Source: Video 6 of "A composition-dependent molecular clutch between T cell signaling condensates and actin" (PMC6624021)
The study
The authors examine how condensates of the T cell signalling adaptor LAT interact with actin, using purified proteins on supported lipid bilayers and live human Jurkat T cells. The bilayer under the cells carries mobile ICAM-1 and OKT3 (an antibody against the T cell receptor complex), so the cell forms a contact that mimics an immunological synapse.

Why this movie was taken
It illustrates the detection and single-particle tracking (uTrack) used for the live-cell measurements. One activated Jurkat cell expressing LAT-mCherry (grey; bright spots are LAT-rich) is filmed by TIRF, which shows only the cell surface at the bilayer. No drug treatment is stated. Cyan outline: detected synapse edge. Track lines: cyan, segments between adjacent frames; red, gaps closed between non-adjacent frames (up to 3 frames). Tails show at most 10 frames. The paper calls the central region of the synapse the cSMAC. Single panel, one frame every 5 s, printed clock 0 to 120 s, scale bar 5 µm.

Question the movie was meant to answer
Where in the contact are LAT condensates found, and how, if at all, do they move over time?

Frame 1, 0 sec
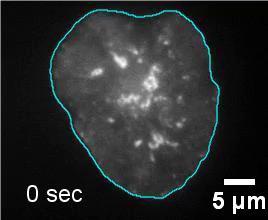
The Jurkat cell has pressed itself onto a bilayer that mimics an antigen-presenting cell: OKT3 engages the T cell receptor complex and mobile ICAM-1 engages the integrin LFA-1. In work on this pathway, the triggered receptor activates ZAP-70, which phosphorylates LAT, a transmembrane adaptor. Phospho-LAT then binds Grb2, SOS, Gads and SLP-76, and their multivalent contacts condense LAT into micron-scale clusters that also recruit actin regulators such as Nck and WASP. Beneath the membrane, actin polymerises at the synapse edge and flows inward, with actomyosin arcs farther in. The movie asks where LAT condensates sit and whether they move relative to that machinery, which is unlabelled here. One caution applies throughout: the same cell appears in the study's Video 10, whose caption describes LAT-mCitrine with an altered Grb2, Grb2Basic-mCherry, so this may not be a LAT-only cell.

The cell is already well spread, with a contact some 27 by 30 µm, so activation is under way. LAT is dim and diffuse across most of the contact, probably unclustered, while the outer margin has few bright spots. The largest LAT-rich assemblies are irregular and lie near the middle, where the cSMAC would form; smaller, separate clusters lie around them. One elongated cluster tapers outward with its broad end toward the centre, as if drawn inward, but a single frame cannot show motion. Some LAT signal could also come from vesicles just beneath the membrane.

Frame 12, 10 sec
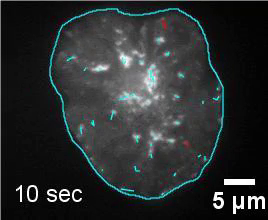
LAT clusters begin to move toward the centre of the synapse from several sides, though not yet everywhere. A cluster left of the central group travels about 1.5 µm inward, those below move up by about 1 µm, and some on the opposite flank shift inward by about 0.8 µm, while one near the lower-right margin moves outward. Typical inward rates are 0.1–0.15 µm/s, close to the 85–95 nm/s measured for actin flow near the edge of Jurkat synapses (PMC5778112), so transport by retrograde actin or actomyosin flow is plausible. The contact's centre hardly shifts, so drift cannot explain opposite flanks converging.

The tapered cluster noted earlier becomes more compact but shifts mostly sideways, with little inward progress, so its shape alone was weak evidence that it was being pulled. Its neighbour elongates roughly along its inward path, probably because the condensate is deformable or is merging with unresolved material. New small LAT spots appear farther out, suggesting fresh clustering or vesicles reaching the membrane. The large central assemblies move little and rearrange locally, as expected if flow delivers clusters there.

The margin reshapes unevenly, bulging outward by about 1 µm in places. Peripheral tracks, some gap-closed, follow dim spots and are still too short to interpret.

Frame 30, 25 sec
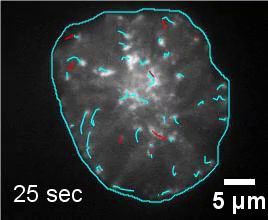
The T cell carries LAT clusters inward on its left and upper sides, but not yet on its right. Tracks are now long enough to show sustained, directed transport rather than diffusion: two clusters in the lower-left periphery travel about 2.5 µm in 15 s (near 0.17 µm/s) on smooth, slightly curved paths, somewhat oblique to the radius. The small upper-left cluster and the large elongated one each cover about 1.7 µm. Neighbours on similar courses suggest a shared carrier, probably unlabelled actin flow; its swirl or actomyosin arcs could bend the paths. LAT-associated vesicles carried along microtubules, as seen in other activated T cells (PMC5964120), cannot be excluded. If this cell also expresses Grb2Basic, weaker grip on actin could contribute to the oblique motion.

A cluster arriving from the lower left reaches the end of the lower central assembly by 20–25 s. Its track stops there, yet a spot remains visible at the assembly's rim, so it has docked rather than clearly fused. The centre looks more confluent, fitting accumulation there, although slight defocus could contribute.

Clusters at the right margin move outward by about 1 µm with the bulging edge instead of advancing, so membrane spreading there outweighs any inward transport.

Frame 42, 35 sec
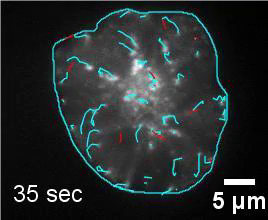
LAT clusters keep being drawn inward, now most clearly as a group above the centre. Two neighbouring clusters there advance about 2 and 1.5 µm in 10 s (0.15–0.2 µm/s) on near-parallel paths, as expected if one moving cytoskeletal network, probably actin, carries both. The upper central assembly also shifts over 1 µm toward the middle, so the earlier view that large assemblies barely move holds only over short times.

Part of the motion is not centripetal. Several lower tracks bend in the same direction by 35 s, inward on one flank but outward on the other, suggesting a cell shift or sheared cortex; some left-side displacement is therefore not transport. Yet another lower-right cluster runs nearly 3 µm, mostly inward, so that flank is not simply being carried along. The right-flank cluster moves slightly inward but mainly obliquely.

Two tracks below and right of the centre join, consistent with condensates merging, though close spots may simply be unresolved.

The upper-left corner retracts by nearly 2 µm and the lower edge by about 1.5 µm while the upper-right edge protrudes by nearly 1 µm, so spreading and retraction are locally controlled as inward transport continues.

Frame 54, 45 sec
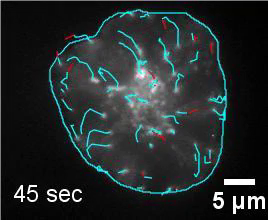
The synapse now delivers LAT clusters into its central pool, and the right flank joins in. Of the paired clusters above the centre, the lower covers about 2 µm in 10 s (roughly 0.2 µm/s), curves inward and reaches the rim of the upper central assembly, where it is barely resolved by 45 s; that fits docking, with fusion or close packing possible. Its partner follows about 1.4 µm along a near-parallel path. On the right, a cluster leaves the margin and moves inward by about 2 µm, the first clear transport there, and lower-right clusters gain 1–1.6 µm.

Lower-left clusters turn sharply and travel about 1.7 µm, but at a large angle to the radius, so only about 1 µm is toward the pool. Since a cluster well below the centre hardly moves, whole-cell drift cannot explain the convergence. Curved, shared paths suggest successive flow zones, perhaps actin retrograde flow then actomyosin arcs, though actin is unlabelled and altered grip on actin could also bend them.

The elongated left cluster swings toward the centre and thins into a strand touching the central group, with a trailing spot tracked separately; it is probably being stretched or sheared.

The upper-left corner retracts by over 1 µm while the right edge protrudes by up to 1 µm, so the contact is still remodelling locally.

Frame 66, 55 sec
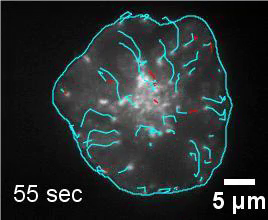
Inward transport now works on nearly every flank. Two clusters on the right move about 1.3 µm inward, while upper-right clusters advance about 1.5 µm. The lower-left trio gains another 1.3–1.7 µm (about 0.13–0.17 µm/s), still partly across the radius, so each comes only 0.8–1 µm nearer the pool. These opposing directions favour a flow converging on the cSMAC, probably actin-based, over whole-cell drift; a cluster below the centre stays put.

The second of the paired clusters reaches the rim of the upper central assembly by 55 s, as the assembly itself shifts about 2 µm toward the middle, and the thin left strand shortens into the central group. Both fit delivery followed by fusion or packing.

The upper-left cluster travels fastest, nearly 4 µm, more around the centre than toward it. The adjacent margin retracts 2 µm or more, and a spot beside it slides the same way, suggesting that local cortical contraction or shear adds to the flow. This cluster loses its track while still visible, so track loss does not mean dissolution.

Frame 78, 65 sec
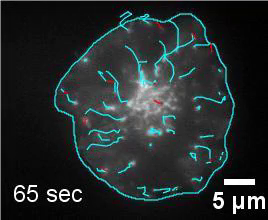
The T cell's inward flow appears to weaken near the centre, where LAT clusters are gathering. The leading lower-left cluster gains about 1.4 µm in 10 s, but its two neighbours gain about 1 µm, slower than before, while more peripheral clusters keep their pace. Two right-flank clusters move in by 1.3–1.6 µm, and a left-edge cluster travels about 2 µm, obliquely then inward. This gradient fits actin-driven transport that fades near the centre: in Jurkat synapses, actin flow falls from about 100 nm/s at the edge to almost nothing at the border of an actin-depleted centre (PMC4956410). The cluster below the centre still stays put.

On the upper right, several clusters advance about 1.7 µm each and now line up in single file toward the pool, as expected if a local stream of cortex carries them along one route.

The upper-left cluster that lost its track is picked up again and turns inward by nearly 2 µm, so its earlier sideways slide was temporary. The cluster ahead of it joins the central pool, now a compact meshwork of LAT-rich strands: probably packed condensates, though submembrane vesicles or a focus change could contribute.

The left and upper-right margins retract by about 1 µm, the left leaving a notch, while the lower edge creeps outward.

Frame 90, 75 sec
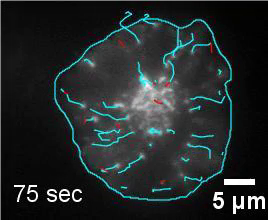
The T cell is still collecting LAT clusters into the centre, and the speed gradient across the contact mostly persists. Outer clusters run at roughly 0.15-0.27 µm/s: the top one leaves the margin and gains about 2.5 µm in 10 s, while two lower-left ones gain about 2 µm. The leading left cluster, some 4 µm from the centre, gains under 1 µm. However, a neighbour about 5 µm out covers nearly 2 µm after lagging, so the slowing is not a smooth function of radius. Probably local differences in actin flow, or in how firmly each cluster grips it, matter too.

Right-flank clusters move in by 0.7-1.4 µm, keeping the convergence real. A bright cluster just above the centre, at the head of the upper-right file, settles onto the upper rim of the central pool. The pool becomes more compact and reaches down to stationary clusters along its lower rim, while the isolated one farther below stays outside it. Packing is likely, although focus could contribute.

The left notch fills, and the upper-right bulge shifts sideways, its crown retracting by over 1 µm as its outer flank spreads by about 1 µm, so edge shape is changing without stopping transport.

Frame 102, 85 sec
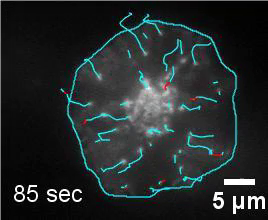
The T cell pulls in its left margin without carrying the nearby LAT cluster along. The edge withdraws about 2 µm within 5 s, while that cluster barely moves, then gains only about 1 µm. The membrane there is probably peeling off or collapsing, separately from the flow carrying clusters, although the detected edge of such a thin, dim margin could also jump. The lower margin and upper-right bulge also retract by about 1.5 µm, against about 1 µm of advance at the right, so the contact shrinks by roughly 6% rather than simply changing shape.

Inward delivery continues: the upper-left cluster gains about 2.5 µm in 10 s and the top one about 2 µm. A left-side cluster follows the route of the one ahead, supporting a shared carrier such as actin flow. On the upper right, the file of clusters now runs up to the pool as a beaded strand, another sign of a persistent route.

The leader on the left has nearly stopped at the rim of the central pool, which fits flow that dies out there or docking against packed condensates. The cluster below the centre also stays put. On the right, one cluster gains about 1.5 µm inward; lower down, another moves about 1.5 µm obliquely to meet its neighbour, possibly merging.

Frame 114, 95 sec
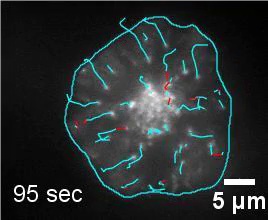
The T cell keeps delivering LAT from its outer contact while its edge is rebuilt. The lower-right margin protrudes by about 2 µm, mostly by 90 s, and faint diffuse LAT appears in the new footprint, as expected when fresh membrane settles onto the bilayer. The right and upper-right margins retract by about 2 µm, after the right edge had briefly advanced.

Clusters on the upper-right, top, upper-left and lower-left flanks advance about 1.6–2.3 µm in 10 s (near 0.2 µm/s), though some upper-right ones travel obliquely. Behind the lower-right protrusion they gain only about 1 µm or less. Actin polymerisation there may be pushing the edge out rather than feeding inward flow, but a top cluster moves fast beside an edge that also advances, so the link is loose.

The leading left cluster gains about 0.7 µm and meets the central pool, favouring docking over a permanent stall short of it. One of the two lower-right tracks that met has ended; merging is possible, but a lost track would look the same.

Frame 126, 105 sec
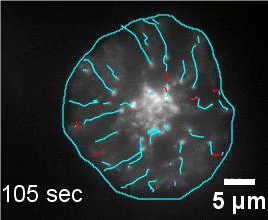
The T cell still funnels LAT clusters into its central pool, but the pull is now clearly lopsided. Several upper-right, upper-left and left-flank clusters advance 1.3-2 µm in 10 s, and a lower-left cluster gains over 2 µm. The lower-right clusters move about 0.6 µm or less. Two lower-left clusters follow the same route in sequence, the follower turning toward the centre where the leader did. That favours a persistent flow path, probably set by actin, over each cluster moving independently.

The top cluster slows to about 0.7 µm while still short of the pool, whereas its neighbour covers nearly 2 µm, so coupling or flow varies locally. The leading left cluster barely moves now that it meets the pool, supporting docking.

The lower-right margin pushes out further by 100 s, then withdraws by 2 µm or more by 105 s, so that protrusion was short-lived. Nearby clusters stay slow during the withdrawal, which weakens my earlier suggestion that protrusion diverts actin from inward flow. The left margin spreads slightly meanwhile.

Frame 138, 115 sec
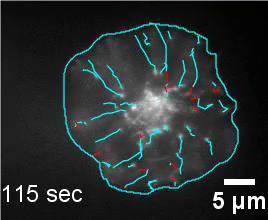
The T cell keeps sweeping LAT clusters inward while its contact changes shape independently. The top margin withdraws steadily by about 1.5 µm and the lower margin by up to 2 µm, as the upper-left and right edges spread by about 1 µm. Whole-cell drift would not do this, so adhesion and cortical tension are probably set locally.

Beneath the spreading upper-left edge, clusters still gain about 1.3-1.7 µm in 10 s, one of them joining the track of the cluster ahead. This further weakens the idea that protrusion robs inward flow, and supports persistent actin-based routes. Of the two top clusters, one advances about 1.6 µm and the other about 2.6 µm, so they draw together short of the pool.

At the left edge LAT forms a broad hazy patch rather than a compact cluster, so the jittery track within it is not good evidence of transport. Most lower-right clusters remain slow (below 1 µm). The docked left cluster and those along the pool's lower rim barely move, consistent with weak flow or tight packing there; the isolated cluster farther below is also still.

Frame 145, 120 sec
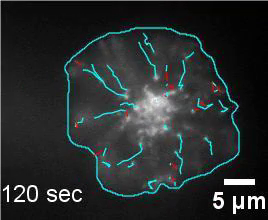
The T cell is still drawing LAT clusters into its centre as the record ends. The top cluster advances about 1 µm in 5 s (near 0.2 µm/s), and a jittering track above it shifts the same way, while upper-left clusters gain about 0.8 µm as they near the pool. The lower-left follower turns toward the centre on the route its leader took, again favouring a persistent, probably actin-driven path. The leader's track ends at the pool's lower rim, compatible with delivery but not proof of fusion. Lower-right clusters hardly move.

The top, upper-right and left margins retract by nearly 1 µm, while the lower-left lobe spreads by about 1 µm beside a deepening notch, so the edge remodels locally. The balance has been toward retraction: the contact now covers about 15% less area than at its widest, at 25 s. The LAT pool, which lay about 3 µm off the contact's centre then, now sits within 1 µm of it. Part of this comes from the pool itself shifting and part from uneven delivery.

Overall, LAT clusters move from periphery to cSMAC with speeds that vary by region; showing that actin carries them would require labelling or perturbing it.

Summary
The T cell forms a synapse on OKT3 and ICAM-1, where, from other work, phosphorylated LAT condenses with its partners and couples to actin. At 0 s the contact is already spread, with irregular LAT assemblies near the middle and separate clusters around them. From 10 s clusters move inward, at first mainly on the left and upper sides while right-margin clusters drift outward with the spreading edge; from 35–45 s nearly every flank contributes. Moving clusters typically travel at 0.1–0.2 µm/s, the fastest at nearly 0.3. Between 20 and 55 s several reach the central assemblies and dock there, as fusion or close packing would require. By 65 s the centre is a meshwork of LAT-rich strands, which is more compact by 95 s. Clusters keep arriving until 120 s, but slow or stop at the pool. The contact spreads until 25 s, then loses about 15% of its area as the margin protrudes and retracts locally, and the lower-right flank delivers little late on. Converging, directed paths suggest a cytoskeletal carrier, probably actin flow, but actin is unlabelled.

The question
LAT clusters occur across the contact, with the largest accumulation in the central region, the presumed cSMAC. Most trackable outer clusters move inward, fastest beyond about 9 µm from the pool and near zero within 3 µm. Convergence from opposite flanks excludes whole-cell drift as the main cause, although the contact drifts by about 2 µm after 25 s and the pool itself shifts from about 3 µm off its centre to within 1 µm. The movie answers location and direction clearly for this cell: 0 s shows scattered assemblies, 35 and 65 s curved, mostly inward tracks, and 95 and 120 s tracks converging on a compact pool. It does not show the mechanism. Typical speeds resemble actin flow in Jurkat synapses (means near 90 nm/s, PMC5778112; on bilayers up to 360 nm/s, PMC2912367), but some spots may be vesicles on microtubules (PMC5964120). The same cell appears in the study's Video 10, whose caption describes Grb2Basic-mCherry with LAT-mCitrine and paths that deviate from radial, so its oblique tracks should not be taken as normal without checking which proteins it expresses.

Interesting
1. Successive clusters share routes: a file on the upper right becomes a beaded strand (65–85 s), and lower-left followers repeat their leaders' turns. Early lower-left clusters turn sharply near 35–45 s and then run well off the radius. Persistent flow lanes, a switch from retrograde flow to actomyosin arcs, or altered grip through Grb2Basic could explain this. Sharing is fairly sure, cause uncertain. Co-image F-actin and myosin, compare cells with normal Grb2, then inhibit each motor system; depolymerise microtubules to test vesicle transport.

2. One isolated cluster below the centre stays within about 0.5 µm of its place from 30 to 120 s while the pool shifts toward it. At first it lies about 10 µm from the pool, where other clusters move, so weak central flow alone does not explain it; it may be uncoupled from actin or anchored to the bilayer. The left leader, by contrast, stops on meeting the pool (85–105 s), which fits docking or flow dying out. Stalling is fairly sure, causes are guesses. Measure actin flow beside each cluster, and photobleach LAT across the pool to test exchange.

3. Edge movement and transport are poorly linked: upper-left clusters keep moving under a spreading edge (115 s), yet lower-right ones lag during both protrusion and retraction (95–105 s). Local adhesion or cluster grip may differ. Moderately sure, because outline jumps could mislead. Co-image LFA-1, actin and a membrane marker, and vary ICAM-1 density.

